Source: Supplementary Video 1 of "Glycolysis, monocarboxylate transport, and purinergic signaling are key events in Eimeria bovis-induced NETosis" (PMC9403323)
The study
The authors expose neutrophils (PMN) isolated from the blood of healthy adult dairy cows to sporozoites of the cattle parasite Eimeria bovis, and test how metabolism, autophagy and purinergic signalling relate to the neutrophil response, including release of extracellular DNA traps (NETs).

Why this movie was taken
It is the live-imaging part, meant to illustrate early interactions of PMN with viable, motile sporozoites. PMN rested for 30 min in the dish, then sporozoites were added 1:1; no inhibitor is mentioned. Single panel, 3D holotomography (Nanolive 3D Cell Explorer, 60x): grey is the label-free image of cells and parasites. Red is DRAQ5, nuclear DNA, used to mark PMN nuclei. Green is SYTOX Green, which stains extracellular DNA and the DNA of dead cells (one results sentence says SYTOX Orange). The paper identifies the green elongated body at time 0 as a dead sporocyst. The printed clock runs from 00:00:00 to 01:01:36, about 12 s per distinct frame if evenly spaced; the text describes 100 min of monitoring. No scale bar.

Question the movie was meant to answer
How do neutrophils and sporozoites behave when together, and do the DNA signals or the viability of either change over time?

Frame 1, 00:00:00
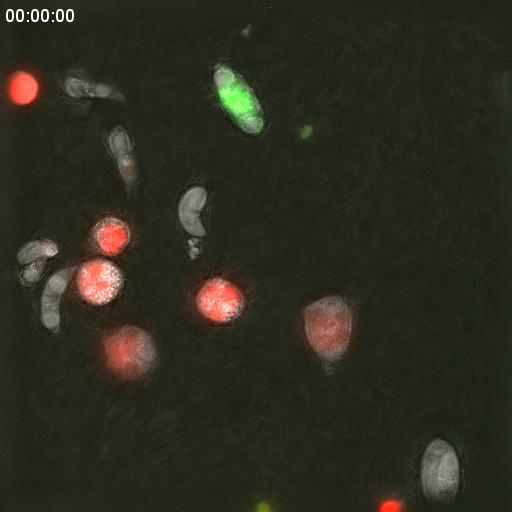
This dish brings together bovine neutrophils and *Eimeria bovis* sporozoites, the invasive stage freed from sporocysts. In the gut, sporozoites must reach host endothelial cells. Apicomplexan sporozoites glide by using an actin-myosin motor to pull surface adhesins backward. Neutrophils can answer parasites by crawling, engulfing, releasing granule contents and oxidants, or casting out chromatin as NETs. The experiment asks which of these follow contact, and whether either partner dies. DRAQ5 enters living cells, whereas SYTOX Green needs exposed DNA or a breached membrane.

At the start, most neutrophils are rounded, with granule-rich cytoplasm around DRAQ5-labelled nuclei, so they look largely unpolarised. One tapers to a narrow tail, which suggests a polarised cell with a trailing uropod, though a still frame cannot show that it is crawling. The crescent-shaped bodies are sporozoites. One lies against a granular neutrophil, but apparent contact alone does not establish attachment or uptake. The large unlabelled oval is probably an intact sporocyst.

SYTOX marks the dead sporocyst and two small bodies of uncertain identity. The neutrophils carry no evident SYTOX signal and no extracellular DNA strands are visible, so their membranes appear intact and NET release is not detectable yet.

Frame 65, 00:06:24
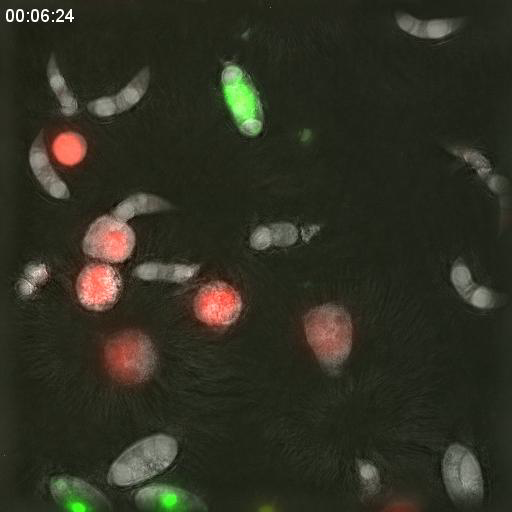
Motile sporozoites drive most of the activity, while the neutrophils mostly hold their positions. Crescent-shaped parasites, with bright internal spheres that are probably refractile bodies, enter, turn and leave within about a minute, consistent with actin-myosin gliding. Sporozoites repeatedly push between the paired neutrophils and work at the upper one. One presses into its side from 00:04:24 and disappears by 00:05:12, leaving an angular cell outline; from 00:05:48 a sporozoite projects from its top, with a pale sphere still overlapping the cytoplasm. This could be a brief passage through the neutrophil, or gliding across its surface, so invasion is possible but not demonstrated.

That neutrophil has the clearest host response: its cytoplasm widens around the nucleus between 00:01:48 and 00:02:36 and stays broad, suggesting activation and spreading, though a shift in focal depth could contribute. The tapered neutrophil has not crawled. The small, uniformly DRAQ5-bright cell drifts, perhaps loosely attached and jostled by parasites.

The additional SYTOX-positive bodies resemble sporocysts and arrive already stained, so no death was witnessed. The fine radiating background texture lacks SYTOX and also surrounds empty areas, so it is not evidence of NETs.

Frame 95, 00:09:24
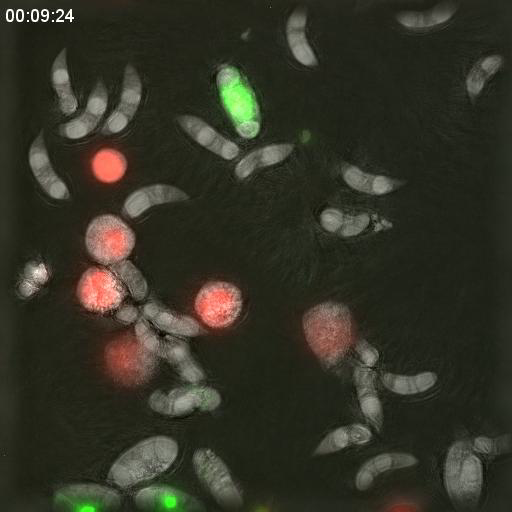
Sporozoites are gathering around neutrophils that respond only slightly. More parasites glide or settle into the field, and by 00:09:24 several overlap among the three lower-left neutrophils, while others touch the narrow end of the tapered one. Similar groups form away from any neutrophil, so shared paths or parasite-parasite contact could explain the crowding without chemoattraction or NET tethering. Motility varies: some sporozoites, at upper left, stay almost still for three minutes, while others move fast enough to blur during acquisition.

The central neutrophil, nearest the tapered cell, puts out small granule-free lobes at changing places on its margin between 00:07:12 and 00:08:12, probably short-lived blebs and the first sign of activity of its own. It is struck by a sporozoite at 00:08:48 but is free and round again by 00:09:24, so that contact produced no capture. The upper neutrophil stays broad after its adjacent sporozoite separates slightly, and becomes more evenly round, weakening the case for directed spreading. No neutrophil crawls or visibly engulfs a parasite.

Neutrophils remain without evident SYTOX signal. Two faintly SYTOX-speckled parasite bodies, perhaps damaged sporocysts, entered that way, so neither NET release nor a new death is shown.

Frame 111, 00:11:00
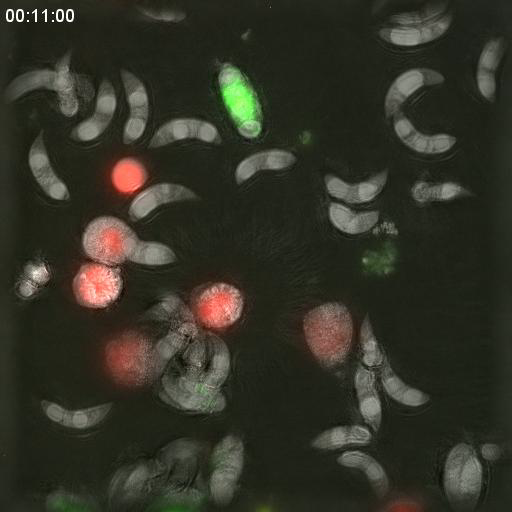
A sporozoite enters the upper neutrophil, probably by its own force. It lies against the cell's lower side at 00:09:24; by 00:09:36 half of it is inside, pinched at the cell margin, with a pale sphere, probably a refractile body, within the cytoplasm; by 00:09:48 nothing remains outside, the neutrophil is larger and its DRAQ5-labelled nucleus is displaced. Rapid, constricted entry without a reaching pseudopod fits active apicomplexan invasion better than phagocytosis, although passage into a deep fold or beneath the cell cannot be excluded. A pointed tip then bulges from another flank, and by 00:10:48 half a sporozoite projects, stalling there through 00:11:00. Eimeria tenella sporozoites can leave cultured kidney cells without damaging them [PMC7880050], so a traversal with an attempted exit is plausible. The neutrophil shows no SYTOX signal, so no lasting membrane breach is detectable.

The central neutrophil shows another small lobe at 00:10:00, and the other neutrophils remain in place while the motile cluster shifts toward the central one. A SYTOX-speckled clump appears away from neutrophils, first diffuse and then sharper, probably debris drifting into focus rather than a NET.

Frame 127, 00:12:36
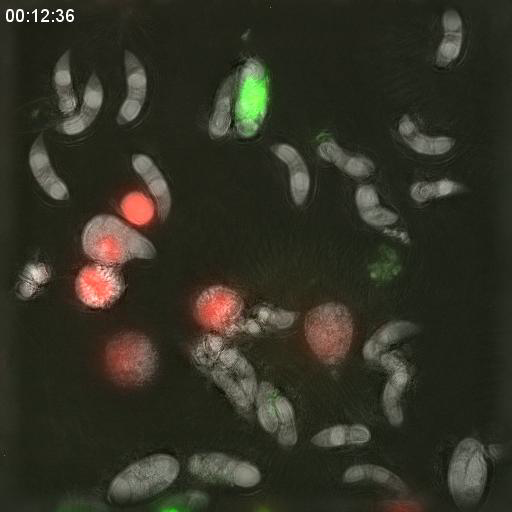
The sporozoite lodged in the upper neutrophil does not finish leaving. Its pointed tip shortens from about 00:11:36, and by 00:12:36 the sharp neck has smoothed into one continuous outline, with the nucleus still displaced. The parasite is probably sliding back into the cell, though the neutrophil may also be extending membrane over it, as in phagocytosis. Either way, this is the longest close association so far, and the neutrophil remains without SYTOX signal.

Several sporozoites work around the central neutrophil, curving beneath it and converging on a granular knot. By 00:12:36 they have mostly shifted away, leaving a beaded link toward one parasite. This could be sticky membrane debris or overlapping refractile bodies; without SYTOX, it gives no evidence of a DNA tether. The central cell raises a clear granule-free lobe at 00:12:00, and the lower paired neutrophil begins doing the same, with a lobe that changes sides between 00:12:12 and 00:12:24. The lower-left one is free of parasites.

Gliding parasites probably push the small DRAQ5-bright cell against the upper neutrophil at 00:12:24 and turn the dead sporocyst, showing they exert force on their neighbours.

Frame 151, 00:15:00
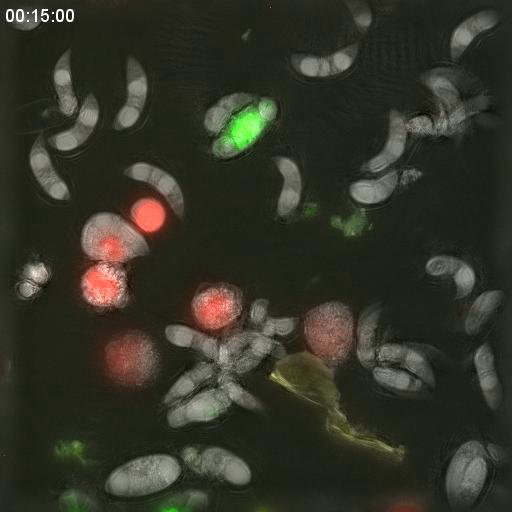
The most striking newcomer is probably debris, not a NET. A folded sheet appears against the tapered neutrophil, first as a diffuse glow over the cell at 00:13:00, then as sharp creases, and by 00:15:00 as a film with a twisted tail. It signals in both fluorescence channels, unlike the SYTOX-stained bodies, so it may be an autofluorescent or dye-binding fragment of oocyst wall that sank into focus. The neutrophil beside it keeps its granular body and weak DRAQ5 signal, whereas a cell casting out its chromatin should lose its nucleus. DNA on the sheet cannot be excluded. A second SYTOX-speckled clump also sinks into focus from 00:13:12, far from any neutrophil.

Below the central neutrophil, the sporozoites re-form as a radiating rosette, perhaps stuck to the granular knot, with no SYTOX strand linking them. The central and lower paired neutrophils keep raising small shifting lobes but do not crawl. The upper neutrophil's projection shortens further, favouring retention of the parasite over exit. A sporozoite alongside the dead sporocyst probably swings it around between 00:14:00 and 00:14:36.

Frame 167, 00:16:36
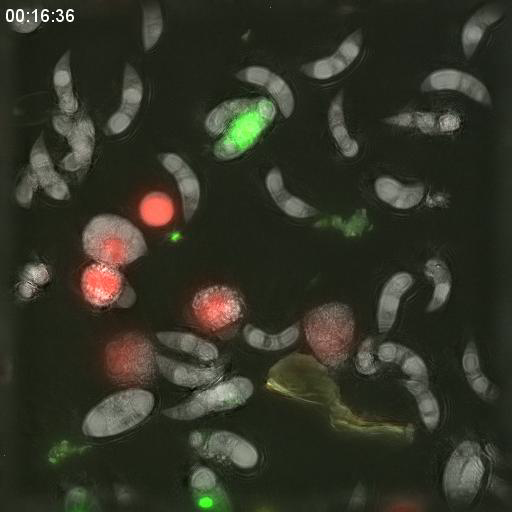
The lobes on two neutrophils become large and persistent. The central one puts out a smooth, granule-free lobe that keeps changing sides: below the cell at 00:15:12, on its right at 00:15:48, at its upper right by 00:16:24 and below again at 00:16:36. No parasite outline follows it, so it is probably a bleb or actin-rich pseudopod sampling the surroundings. Such shifting protrusions in other leukocytes can precede crawling, but this cell stays in place. The lower paired neutrophil also shows a clear lobe by 00:16:36, although a sporozoite beside it at 00:16:24 may have slid underneath. The upper neutrophil's projection is now only a small corner, so the parasite has almost fully withdrawn into, or beneath, the cell.

The sporozoite rosette repeatedly swings open and closed around the granular knot, which supports a shared sticky attachment. Its members brush the central neutrophil without being engulfed.

A small SYTOX-positive particle appears beside the DRAQ5-bright cell at 00:16:24 and lies clear of it by 00:16:36. Its origin is unknown, but it forms no strand, and the neutrophils remain without evident SYTOX signal.

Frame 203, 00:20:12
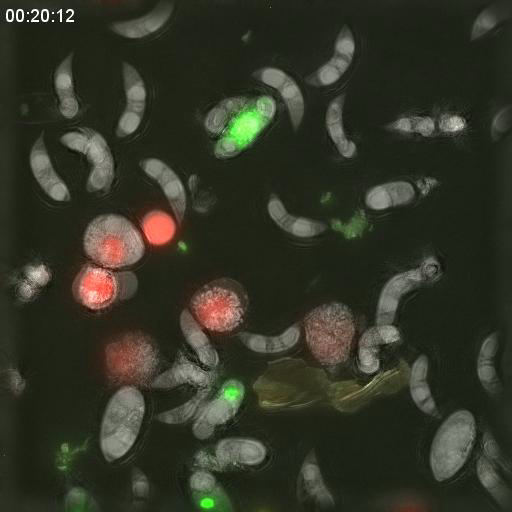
The central neutrophil and the lower paired one keep throwing out smooth lobes that appear on different sides. The central cell's lobe lies at its lower left at 00:17:12, right at 00:17:48, left at 00:18:24 and upper right by 00:20:12. The lower cell repeats this with no parasite outline beneath it, so a sporozoite under its lobe is now unlikely. Circulating blebs, driven by cortical contraction, are known in other cells and fit this pattern, but neither cell crawls. A sporozoite tip repeatedly touches the central neutrophil without capture, and the lobes do not consistently face it.

The upper neutrophil rounds up by about 00:18:00 without releasing its parasite. Its outline stays about a quarter larger than before the sporozoite entered, and smooth pale regions lie beside its displaced nucleus, so the parasite is probably still inside, although no clear outline of it shows.

SYTOX signal rises in a parasite body beside the rosette: faint speckles at 00:16:36 become a compact bright spot between 00:19:00 and 00:20:12. This may be the first loss of parasite membrane integrity within view, with dye reaching a nucleus, though rotation into focus is possible. No neutrophil is evidently SYTOX-positive and no strands appear, so NETs cannot be credited.

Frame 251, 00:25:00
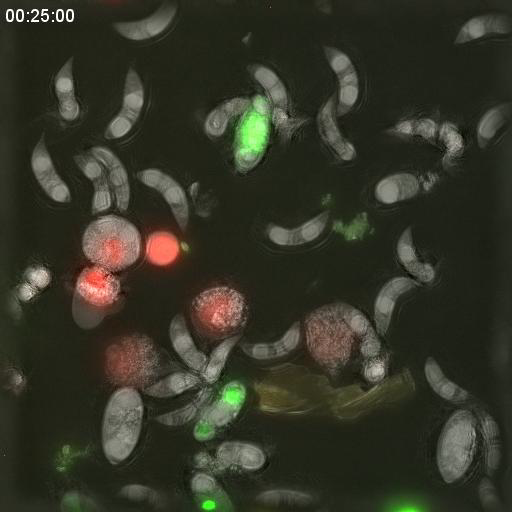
Membrane failure is probably progressing in the parasite body beside the rosette. Its first SYTOX spot persists and enlarges, and a second emerges at the opposite end by 00:22:36, becoming distinct by 00:25:00. Eimeria sporocysts normally hold two sporozoites, so the dye may be reaching two nuclei in turn. The persistence makes brief rotation into focus less likely.

At the lower edge, DRAQ5 signal gives way to a mixed signal by 00:22:36 and bright SYTOX by 00:25:00. This could be the first neutrophil to lose membrane integrity, but the object is mostly out of view, and a different body may have moved in. Neither spreading chromatin nor a strand is visible.

The lower paired neutrophil still cycles its lobe, from its right to a large lower-left protrusion, while the central one's lobe becomes inconspicuous. Sporozoites press against the upper and tapered neutrophils without visible capture. One arriving at 00:24:12 probably swings the dead sporocyst around by 00:25:00, so many parasites remain vigorous.

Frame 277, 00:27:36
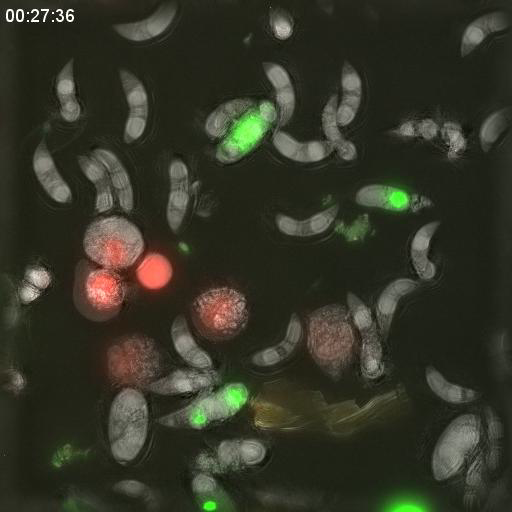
A parasite loses membrane integrity away from any neutrophil. The stout body near the SYTOX-speckled clump is unstained through 00:26:24, faintly SYTOX-positive at 00:26:48, and by 00:27:12 holds a compact bright spot that persists. Such a fast rise suggests a breach that let dye reach its nucleus. It is probably the sporozoite that has trailed a granular clump since the opening of the movie, so earlier damage, perhaps from excystation, may have primed it. With no neutrophil touching it, contact killing is unlikely here, though soluble factors cannot be excluded.

The two-spot body beside the rosette keeps both signals as it swings at about 00:26:24, further weakening focus as the explanation.

The lower paired neutrophil's lobe shifts from right to below, left and back to upper right between 00:25:24 and 00:26:48, as expected of a circulating bleb; its nucleus also changes shape, yet the cell stays anchored. The sporozoite separates from the tapered neutrophil uncaptured. The in-view neutrophils remain SYTOX-negative; the lower-edge signal enlarges, but its source stays mostly hidden, and no strands appear.

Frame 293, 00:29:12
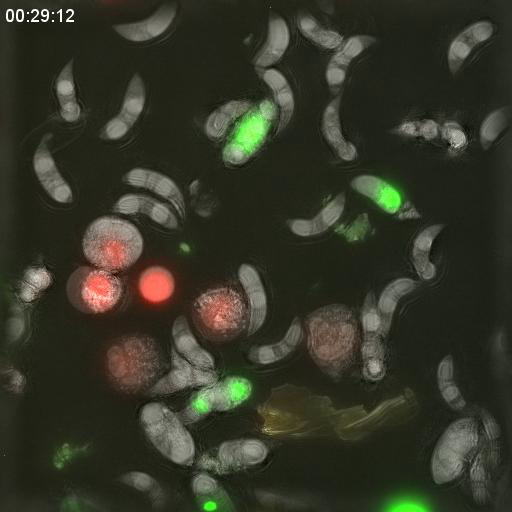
Membrane failure spreads its effects within the recently breached parasite. Its compact SYTOX spot broadens from 00:28:24 and by 00:29:12 fills one end of the body, while the other end stays dark. The nucleus is probably swelling or leaking DNA into the surrounding cytoplasm, although the body also turns, which could present that end more broadly. No neutrophil touches it.

The lower paired neutrophil still cycles its granule-free lobe, from lower left to right at 00:28:00 and back to left by 00:28:48. Its granular body shifts left when the lobe swells rightward, as expected if cortical contraction drives fluid cytoplasm into a weak spot.

A sporozoite reaches the central neutrophil between 00:28:48 and 00:29:12 and lies along its flank, but the cell sends no lobe toward it. Two others pivot together above the upper neutrophil without being held. The small DRAQ5-bright cell slips downward, supporting weak attachment. In-view neutrophils remain without evident SYTOX signal or strands.

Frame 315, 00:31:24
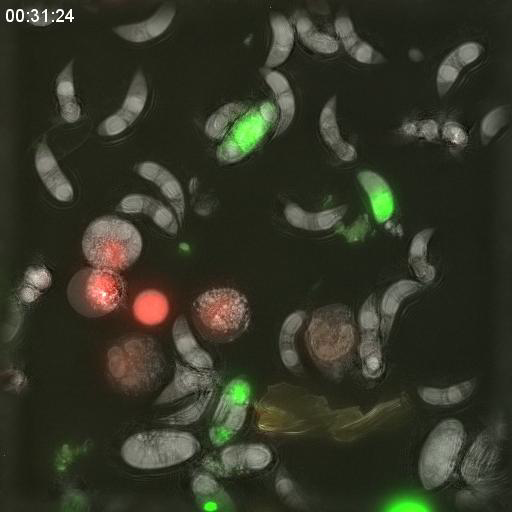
Dye penetration continues through the parasite breached a few minutes ago. Its SYTOX signal, confined to one end at first, extends faintly along the whole body by 00:31:24 and stays brightest at the original spot, as expected if DNA is leaking from its nucleus or dye is binding elsewhere. The two-spot body beside the rosette now shows lengthwise internal outlines, strengthening the idea of a sporocyst holding two dying sporozoites.

A very faint SYTOX rise begins in the nuclei of the tapered and lower-left neutrophils at about 00:30:00 and in the central one about a minute later, while a neighbouring sporozoite stays dark. Such near-simultaneous onsets suggest a shared stress making their membranes slightly leaky. In the lower-left cell, rounded compartments, probably nuclear lobes, become clearer as DRAQ5 dims; slow dimming since early in the movie may be bleaching.

The rosette remains vigorous: a member swings outward between 00:29:36 and 00:30:00 as the neighbouring sporocyst turns, probably by being pushed. The sporozoite beside the central neutrophil leaves by 00:29:36, uncaptured; by 00:30:24 one rests along the tapered cell without provoking a lobe. The lower paired neutrophil holds its lobe rightward for over a minute, then flips it left by 00:31:24. No SYTOX strands appear.

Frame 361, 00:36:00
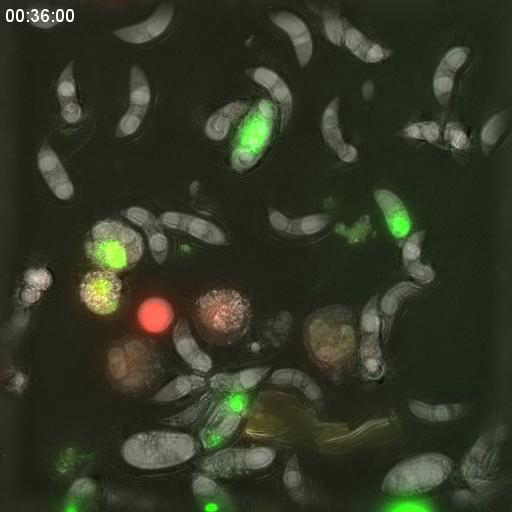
The two paired neutrophils lose membrane integrity, the first clear neutrophil deaths within view. The lower one goes first: its circulating lobe is full at 00:31:48 and gone at 00:32:00, and SYTOX starts rising by 00:32:12, reaching half its final level at about 00:34:24. Cortical contraction supplies the pressure that inflates blebs [PMC3989058], so the lobe may have deflated because the membrane was breached, or because the cortex failed just before. The long blebbing may have been a prelude to death rather than exploration.

The upper neutrophil fails abruptly: its nucleus is SYTOX-dark at 00:35:12 and strongly stained by 00:36:00. As its cytoplasm thins, two pale rounded bodies and a curved outline emerge beside the nucleus. They resemble the refractile bodies and form of the free sporozoite next to it, so the parasite that entered this cell was probably retained, and it remains SYTOX-dark. It may have injured its host, but the lower cell had no comparable passage, so stress, shared signals or light damage remain possible.

SYTOX stays within both outlines, fitting lytic death or an early, unreleased NET stage; no strands appear. Faint SYTOX outlines a horseshoe-shaped nucleus in the tapered neutrophil from about 00:33:12. The sporozoite beside it leaves by 00:33:36, and rosette members keep moving.

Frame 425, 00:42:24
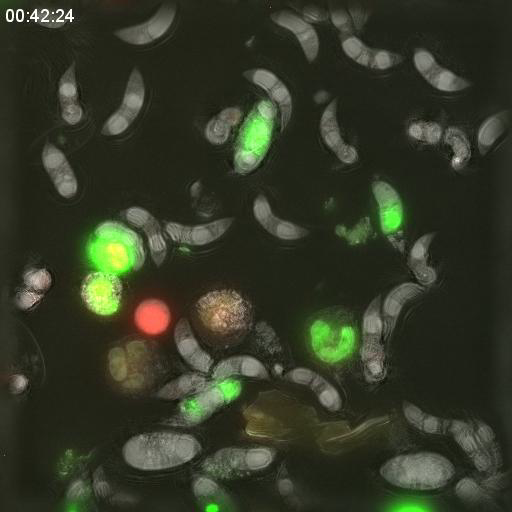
Loss of membrane integrity now spreads to a third neutrophil, the tapered one, and its nucleus keeps its shape as it happens. SYTOX, already faint in its horseshoe-shaped nucleus, builds slowly, then brightens sharply between 00:40:24 and 00:41:12. In NETosis studied in human neutrophils, the lobed nucleus loses its shape and chromatin fills the cell before the membrane ruptures [PMC6138659], so this retained shape favours lytic death without chromatin release.

The upper neutrophil differs: SYTOX spreads from its nucleus across the host side of the cell by 00:42:24, around a core still holding DRAQ5. Its chromatin may be decondensing, an early NET-like stage, although saturation and glare exaggerate the spread. The spread stops against a pale, curved body with two refractile spheres, now clearly sporozoite-shaped, which stays SYTOX-poor; this parasite apparently outlives its host.

The lower-left neutrophil's nuclear lobes shift from DRAQ5 toward a faint mixed signal, and the central one shows a hint of this, so both are probably leaking. The small DRAQ5-bright cell stays SYTOX-negative.

Two round, diffuse SYTOX glows drift above the layer between about 00:37:00 and 00:40:48, one sharpening as it crosses. They are probably dead cells or parasites afloat, with no visible strand. Rosette members still pivot as the two-spot body turns by 00:40:24, but many other sporozoites barely shift, suggesting waning motility.

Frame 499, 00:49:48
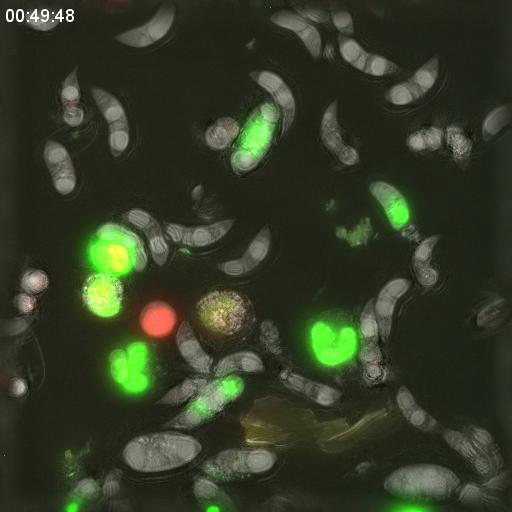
A fourth neutrophil, the lower-left one, loses membrane integrity. Its nuclear lobes show only a faint mixed signal through 00:44:48, become distinctly SYTOX-positive by 00:46:00 and shine strongly by 00:49:48. The slow leak followed by a steep rise resembles the tapered cell, suggesting a small permeability defect that then gives way. Separate lobes remain, again favouring lytic death over NETosis. The tapered cell's horseshoe fills in and its notch narrows, so its chromatin may be swelling, although signal saturation would look similar.

The upper neutrophil's SYTOX halo hardly expands, which weakens the idea of progressive decondensation. The central neutrophil gains only a slight SYTOX tint and keeps its granular body, so it may be next. No strands emerge.

Several sporozoites slowly turn nearly in place, including one above the central neutrophil, without SYTOX signal. They probably retain intact membranes but glide little, and no neutrophil holds them. Neutrophils are failing without having visibly trapped these parasites.

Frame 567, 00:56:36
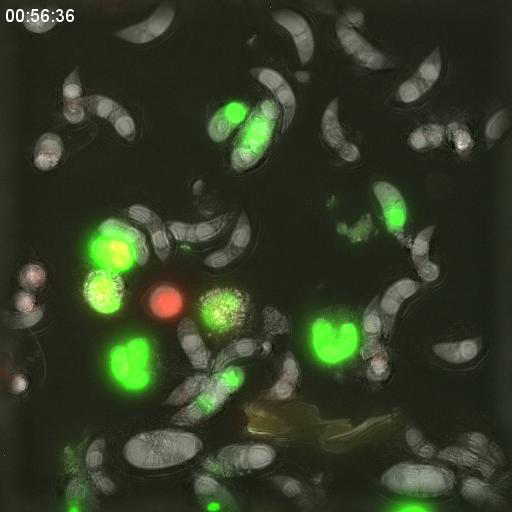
The central neutrophil becomes the fifth to lose membrane integrity, as its slight SYTOX tint foretold. Its mixed signal creeps up through 00:53:12, then SYTOX climbs faster from about 00:54:24 and dominates the nuclear region by 00:56:36. The signal stays within a still-granular body, so it has neither cast out chromatin nor visibly degranulated. The tapered, lower-left and central cells all began leaking within about a minute of each other near 00:30:00 but gave way at about 00:40, 00:45 and 00:54. That suggests a shared stress, such as parasite products, dye or light exposure, acting on cells of unequal susceptibility. The small DRAQ5-bright cell still largely excludes SYTOX.

A parasite beside the dead sporocyst fails faster: SYTOX-dark at 00:54:24, it is faintly stained throughout at 00:55:36 and has a compact bright spot at 00:56:36, probably its nucleus. No neutrophil touches it, so contact killing is again unlikely.

The sporozoite near the rosette swings from outstretched to upright, and another above the central neutrophil pivots; both remain SYTOX-negative and uncaptured. Some parasites therefore outlast the neutrophils. A broad SYTOX haze sweeps past the lower cells between 00:53:24 and 00:54:24, probably from a body floating out of focus, and no DNA strands appear.

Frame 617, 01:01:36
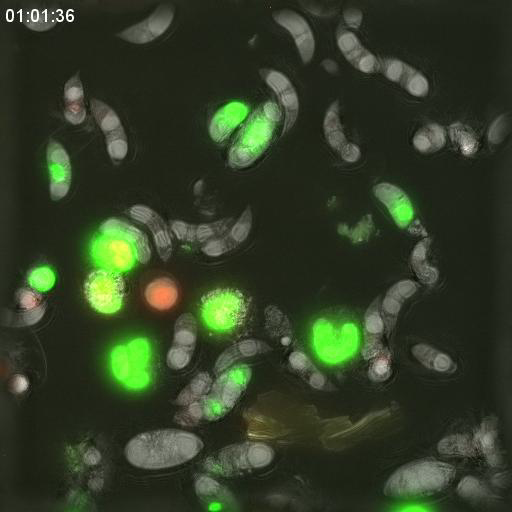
Membrane failure now reaches nearly every neutrophil-side cell and more parasites. The small DRAQ5-bright cell, which had largely excluded SYTOX, takes on a faint mixed signal from about 00:57:36 that deepens by 01:01:36. It is probably beginning the same slow leak, so its earlier resistance was likely only delay. The central neutrophil's SYTOX strengthens within its granular body.

Parasites fail faster. A round, probably end-on sporozoite at the left edge goes from weak DRAQ5 to partial SYTOX by 00:57:00 and is bright by 00:57:36. Above it, another, still upright at 01:00:48, lies flat by 01:01:12 with faint SYTOX and has a bright centre by 01:01:36, so it probably lost its end-on attachment as its membrane failed. Neither touches a neutrophil. The parasite beside the dead sporocyst fills with SYTOX, suggesting leaked DNA.

Other sporozoites still pivot unstained, and the one curled in the dead upper neutrophil keeps its outline and remains SYTOX-poor, so host death has not visibly killed it. Both partners are dying, perhaps from shared stress or light, and no extracellular DNA strands or NET-trapped parasites appear by the end.

